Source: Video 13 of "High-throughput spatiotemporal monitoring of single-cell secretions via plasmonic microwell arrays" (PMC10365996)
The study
The authors place single cells in open PDMS microwells on a gold film pierced with nanoholes. Near-infrared light (850 nm LED) passing through the film gives an optical image of the cell. Antibody (IgG) bound by protein A/G on the surface changes the transmitted intensity, which is used to compute separate secretion maps.

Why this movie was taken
It belongs to the part on IgG secretion and cell division in mouse hybridoma cells (anti-CD45.1). It is the optical time-lapse of a cell the authors call a mother cell; the daughters and the secretion maps are in other files. One panel, greyscale, label-free, no fluorescent marker. The yellow line is the cell boundary drawn by the machine-learning tracking. The large ring is the microwell border (200 µm diameter in the standard design). A clock is printed: 17 frames, 0 to 160 min, about 10 min apart. No scale bar.

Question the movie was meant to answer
How do the position, outline and appearance of this cell behave over the period in which its secretion is measured?

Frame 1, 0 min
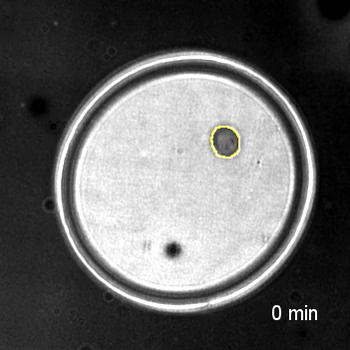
A single hybridoma cell, an antibody-secreting B cell fused to a myeloma partner, sits alone in its microwell. Such cells normally make IgG heavy and light chains in an extensive rough endoplasmic reticulum, assemble and glycosylate them along the ER-Golgi route, and release antibody continuously by vesicle fusion. The myeloma parentage lets them keep dividing while they secrete. Here, released anti-CD45.1 IgG would diffuse to the gold floor and be captured by protein A/G. That signal is computed separately, so this image reports the cell body, not its secretion. The experiment asks whether the source of antibody moves, changes shape or divides while its output is measured.

At the start the cell is compact and slightly oval, as expected for a weakly adherent lymphoid cell, and its outline shows no spread lamella, long protrusion or cleavage furrow. It lies off-centre but clear of the wall, darker than the floor because it attenuates or scatters the transmitted light. Its interior holds two darker patches, one against a flank, which cannot be assigned to a nucleus or other organelle. With the well border taken as 200 µm, the traced cell is about 26 by 22 µm, large for a hybridoma. It may be well advanced in its cycle, but a compact shape alone cannot show mitosis, and viability is not tested here.

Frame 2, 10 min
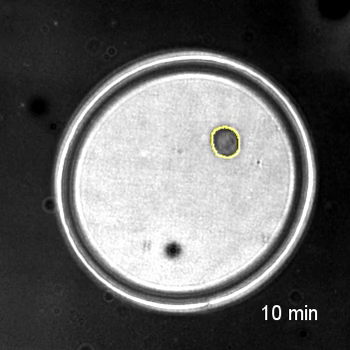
The hybridoma cell holds its place and its rounded form over these ten minutes, with only tiny changes in the traced outline, no larger than the uncertainty of the tracking. It is not crawling: motile lymphocytes in other settings often cover several micrometres per minute, which would have carried this cell well away from its starting point. Weak adhesion without a sustained leading edge could explain this, though the image cannot show whether the cell is attached or merely settled on the floor.

The cell neither elongates nor pinches at its middle, so it shows no sign of cytokinesis. Its mottled interior looks slightly different, but organelle movement, a small rotation or a focus change could each cause that. Steady shape is compatible with continued secretion, because vesicle traffic and fusion are too fine to see here. Any IgG released in this interval would come from an essentially fixed source.

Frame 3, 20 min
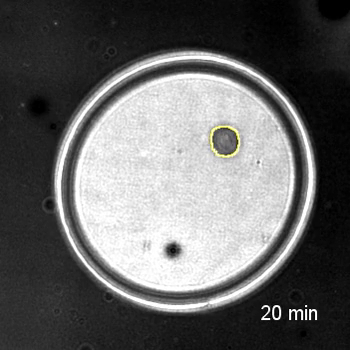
The hybridoma cell keeps its shape for a second ten-minute interval, with about the same size and a compact, slightly squarish outline; its centre shifts by less than a micrometre and the small differences along the traced edge are within tracking error. A steady size with no blebs or sudden loss of contrast gives no hint of lysis or apoptotic breakdown, so the cell is probably holding its volume and membrane intact, though no viability marker confirms this.

The interior is still mottled, but the dark patches seen from the start begin to fade and a faint lighter streak shows near the middle. Organelles could be reorganising or the cell turning slightly, but fixed marks on the floor sharpen over the same interval, so a small refocus may account for some of it; none of this can be read as a spindle or chromosome plate. The cell has not elongated or furrowed. Because mitosis in cultured mammalian cells commonly lasts around half an hour to an hour, twenty quiet minutes fit interphase but do not exclude an early mitotic stage.

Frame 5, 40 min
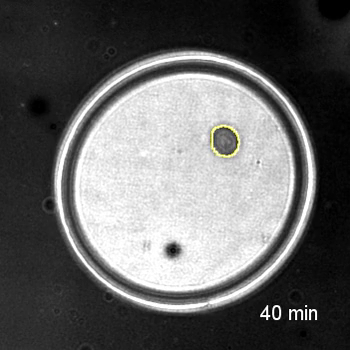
The hybridoma cell keeps its place and size over these twenty minutes, remaining a single compact body, while its interior visibly rearranges. One flank of its traced outline looks straighter at 40 min, but the shift is only about the width of the line and is not evidence of a protrusion or of spreading.

Forty minutes without elongation or a furrow makes it less likely that the cell was already well into mitosis at the start, so interphase is now the better guess, though a slow or recently begun mitosis remains possible. The dark patch beside the flank has gone by 30 min, and the faint lighter texture has taken on a more curved pattern by 40 min. Fixed marks on the floor stay equally sharp, so a focus change is an unlikely cause; organelle movement or a slight rotation of the cell fits better, and this image cannot tell them apart. Any IgG released would still come from one undivided, nearly fixed source.

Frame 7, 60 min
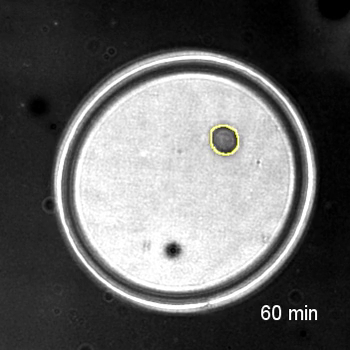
The hybridoma cell makes its first small lasting-looking change while remaining a single undivided body: between 40 and 60 min one lower flank draws in by at most about 1.5 µm, its outlined area falls about 5%, and its dark rim becomes broader and deeper around a paler middle. The centre moves about a micrometre as a result, with no leading edge, so this is not crawling. The cell could be rounding, settling or losing a little volume. However, fixed marks on the floor soften slightly in the same interval and part of the cell's dark edge still lies just outside the line, so a focus change and tracing error probably contribute.

A full hour without elongation or a furrow further favours interphase, although a prolonged mitotic arrest would also leave the cell round and undivided. Cultured hybridomas commonly take most of a day to double, so an hour covers only a small part of the cycle. Growth could be continuing unseen, because a cell doubling its volume in that time would widen by only a few tenths of a micrometre per hour, too little for this outline to resolve. The faint curved texture inside persists but still cannot be assigned to an organelle.

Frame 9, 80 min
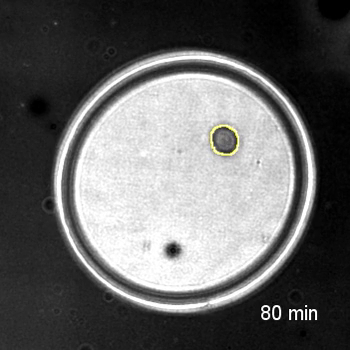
The hybridoma cell again shows no visible change of state: it stays in place as one compact, undivided body through 70 and 80 min. A slight cut-in of the traced outline on one lower flank is no wider than the line, so it is not a furrow or a retracting edge.

This outward quiet does not mean the secretory pathway is idle. In other antibody-secreting cells, newly made IgG commonly takes from tens of minutes to a few hours to fold, assemble and pass through the ER and Golgi, so some antibody synthesised near the start could have left the cell by now. Membrane added by vesicle fusion is normally balanced by endocytosis, which would let the cell secrete without visibly enlarging. The paler, curved texture inside is now somewhat ring-like, but light bending through a rounded cell could produce it as readily as a nucleus or shifting organelles.

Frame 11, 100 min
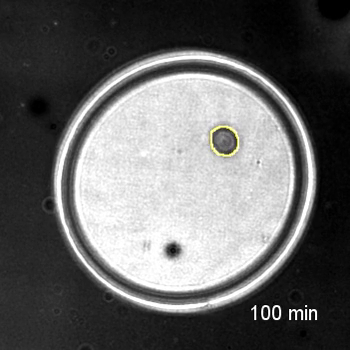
The hybridoma cell stays settled and undivided through 90 and 100 min, with no visible change of state. The slight cut-in on its lower flank at 80 min has not deepened and the edge there is smooth again, which supports reading it as tracing noise: a cytokinetic furrow in cultured mammalian cells usually ingresses within minutes to tens of minutes. The upper flank now looks straighter, and the outline sits well under a micrometre from its 80 min place, both still within the flicker seen earlier.

The paler ring inside persists and looks more concentric. A rounded cell acting as a small lens remains a likely cause, so it cannot be called a nucleus. Free IgG would probably take a few minutes to diffuse across this well, yet the companion secretion map at the same time places most of its signal within about 6 µm of the cell's edge, mainly along one flank. Capture therefore looks local, perhaps because protein A/G binds antibody before it spreads, and a source that holds its place helps keep that deposit in one spot.

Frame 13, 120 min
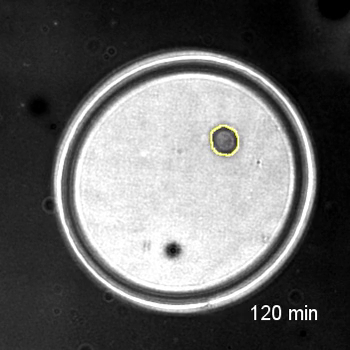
The hybridoma cell completes two hours as one settled, undivided body, with no visible change of state through 110 and 120 min. Its outline turns slightly more angular and taller, but only by about the width of the traced line, so this shows neither growth nor the elongation of anaphase. The pale interior now looks more like a broad disc inside a darker rim than nested rings. A nucleus surrounded by denser cytoplasm could look like this, but so could light bending through a rounded cell.

Two hours without division makes an ordinary mitosis already under way at the start unlikely; the cell is probably in interphase, when protein synthesis and secretion normally continue. The companion secretion map shows antibody signal as a crescent against the same flank, no longer growing in this interval. Because the cell has neither left nor split, that levelling off more likely reflects slower release, or local protein A/G sites filling up, than a change in where the source sits.

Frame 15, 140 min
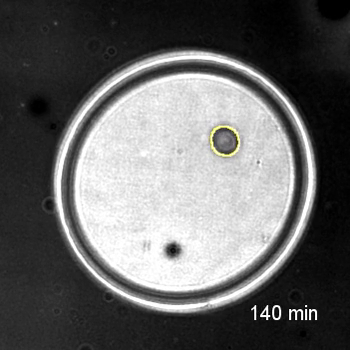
The hybridoma cell remains one settled, undivided body through 130 and 140 min, but its middle brightens: the centre of the pale disc transmits about 15% more light at 130 min than at 120 min and stays bright at 140 min. The floor keeps its brightness and its marks grow no sharper, so the change probably lies in the cell, such as organelles shifting or the cell body acting as a stronger lens. It is not a chromosome plate that can be recognised. The outline loses the angular corners of 120 min and is nearly circular by 140 min, a change only about as wide as the traced line and best read as tracing flicker.

Rounding is a weak cue here anyway. Adherent cells turn from flat to spherical on entering mitosis, whereas lymphoid cells in suspension stay spherical throughout the cycle (PMC6534395), and this weakly adherent cell was already compact. The distinction matters for output: in many mammalian cells, ER-to-Golgi transport is reduced in mitosis as the Golgi disperses, and another hybridoma line paused its IgM secretion during division (PMC12021086), so a still-interphase cell, the likelier state, could keep exporting IgG.

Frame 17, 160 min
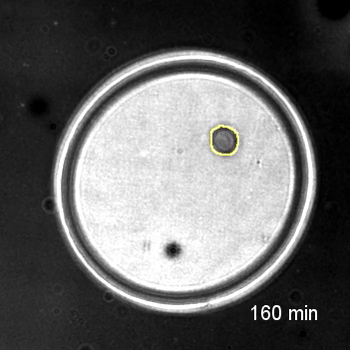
The hybridoma cell ends the recording much as it began, a single settled body with no furrow, bleb or protrusion. Its outline turns angular again at 150 min and stays so at 160 min, with one straighter flank, but the change is about one line width and the shift in place less than a micrometre. Its return fits tracing flicker, though slight cortical flattening cannot be excluded. The bright middle of 130 to 140 min fades back to its earlier level, so it was transient, while the pale disc inside its darker rim persists.

The cell therefore neither crawled nor divided over 160 minutes. The companion secretion map rises along one flank until about 80 to 90 min and then grows no further; since the source neither left nor split, release, diffusion or antibody capture would be likelier causes. Interphase remains the best guess, since an ordinary mitosis would probably have produced visible division. The name "mother cell" is explained only elsewhere: a companion recording of the same well opens with two adjoining bodies, so the division falls outside this movie. Viability remains plausible but untested by this image.

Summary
A hybridoma cell couples antibody secretion with continued proliferation: it normally assembles IgG in the ER, exports it through the Golgi and releases it by vesicle fusion. Here protein A/G on the gold floor would capture that IgG, but the secretion maps are separate, so this movie shows only the state of the source.

From 0 to 160 min the cell remains one compact, weakly spread body, with no furrow, lasting protrusion or bleb. It is slightly oval at 0 min, about 26 by 22 µm. Its outlined area falls about 5% between 40 and 60 min as one flank draws in, then stays level while the outline flickers between rounded and angular. Net displacement is only about 1 to 1.5 µm, mostly reached by 60 min. Inside, dark patches present at 0 to 10 min fade by 30 to 40 min, a darker rim forms by 60 min around a ring-like and later disc-like middle, and the middle brightens briefly at 130 to 140 min. Interphase is likely; viability is not shown.

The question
The cell stays almost fixed, shifting less than a tenth of its width. Its outline remains compact, becomes slightly smaller by 60 min and then changes by only about the width of the tracking line. Its appearance changes modestly, from patchy, through curved and ring-like, to disc-and-rim.

The movie answers clearly for gross position and outline, and only partly for internal appearance, because fixed marks on the floor show small focus changes, sharpening by 20 min and softening from 50 to 60 min. It shows no division; a companion recording of the same well opens with two adjoining bodies. The companion secretion map rises along one flank until about 80 to 90 min and then levels off, while this source neither leaves nor divides.

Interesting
First, the cell's interior changes in steps with different likely causes. The rearrangement between 20 and 40 min happens at steady focus, so it probably reflects organelle movement or rotation; the deeper rim by 60 min coincides with softer focus and is less certain. The bright middle at 130 to 140 min comes without a change in floor brightness or a clear focus step, so I think it is real, but I do not know its cause. A non-secreting mother cell in a companion movie also brightens in its middle, so this need not report secretion. Live DNA and ER dyes with focal stacks would test it.

Second, the outlined area shrinks by about 5% by 60 min. The cell may be rounding after loading, losing a little volume or tilting. The non-secreting cell's outline shrinks by about a tenth over its first 40 min, which suggests settling or tracing and not secretion. Confidence is low; repeated three-dimensional volume imaging of many cells would separate these.

Third, the cell barely travels, despite the motility of many lymphocytes. It may lack sustained polarity or traction, or be held by surface IgG binding protein A/G; other mouse hybridomas do carry surface IgG (PMC4552657). The non-secreting cell is just as still, which weakens the tethering idea if it lacks surface IgG. Cells of another hybridoma line attach to a similar sensor by filopodia (PMC12021086), a simpler explanation. Blocking protein A/G, or applying gentle flow, would test it.

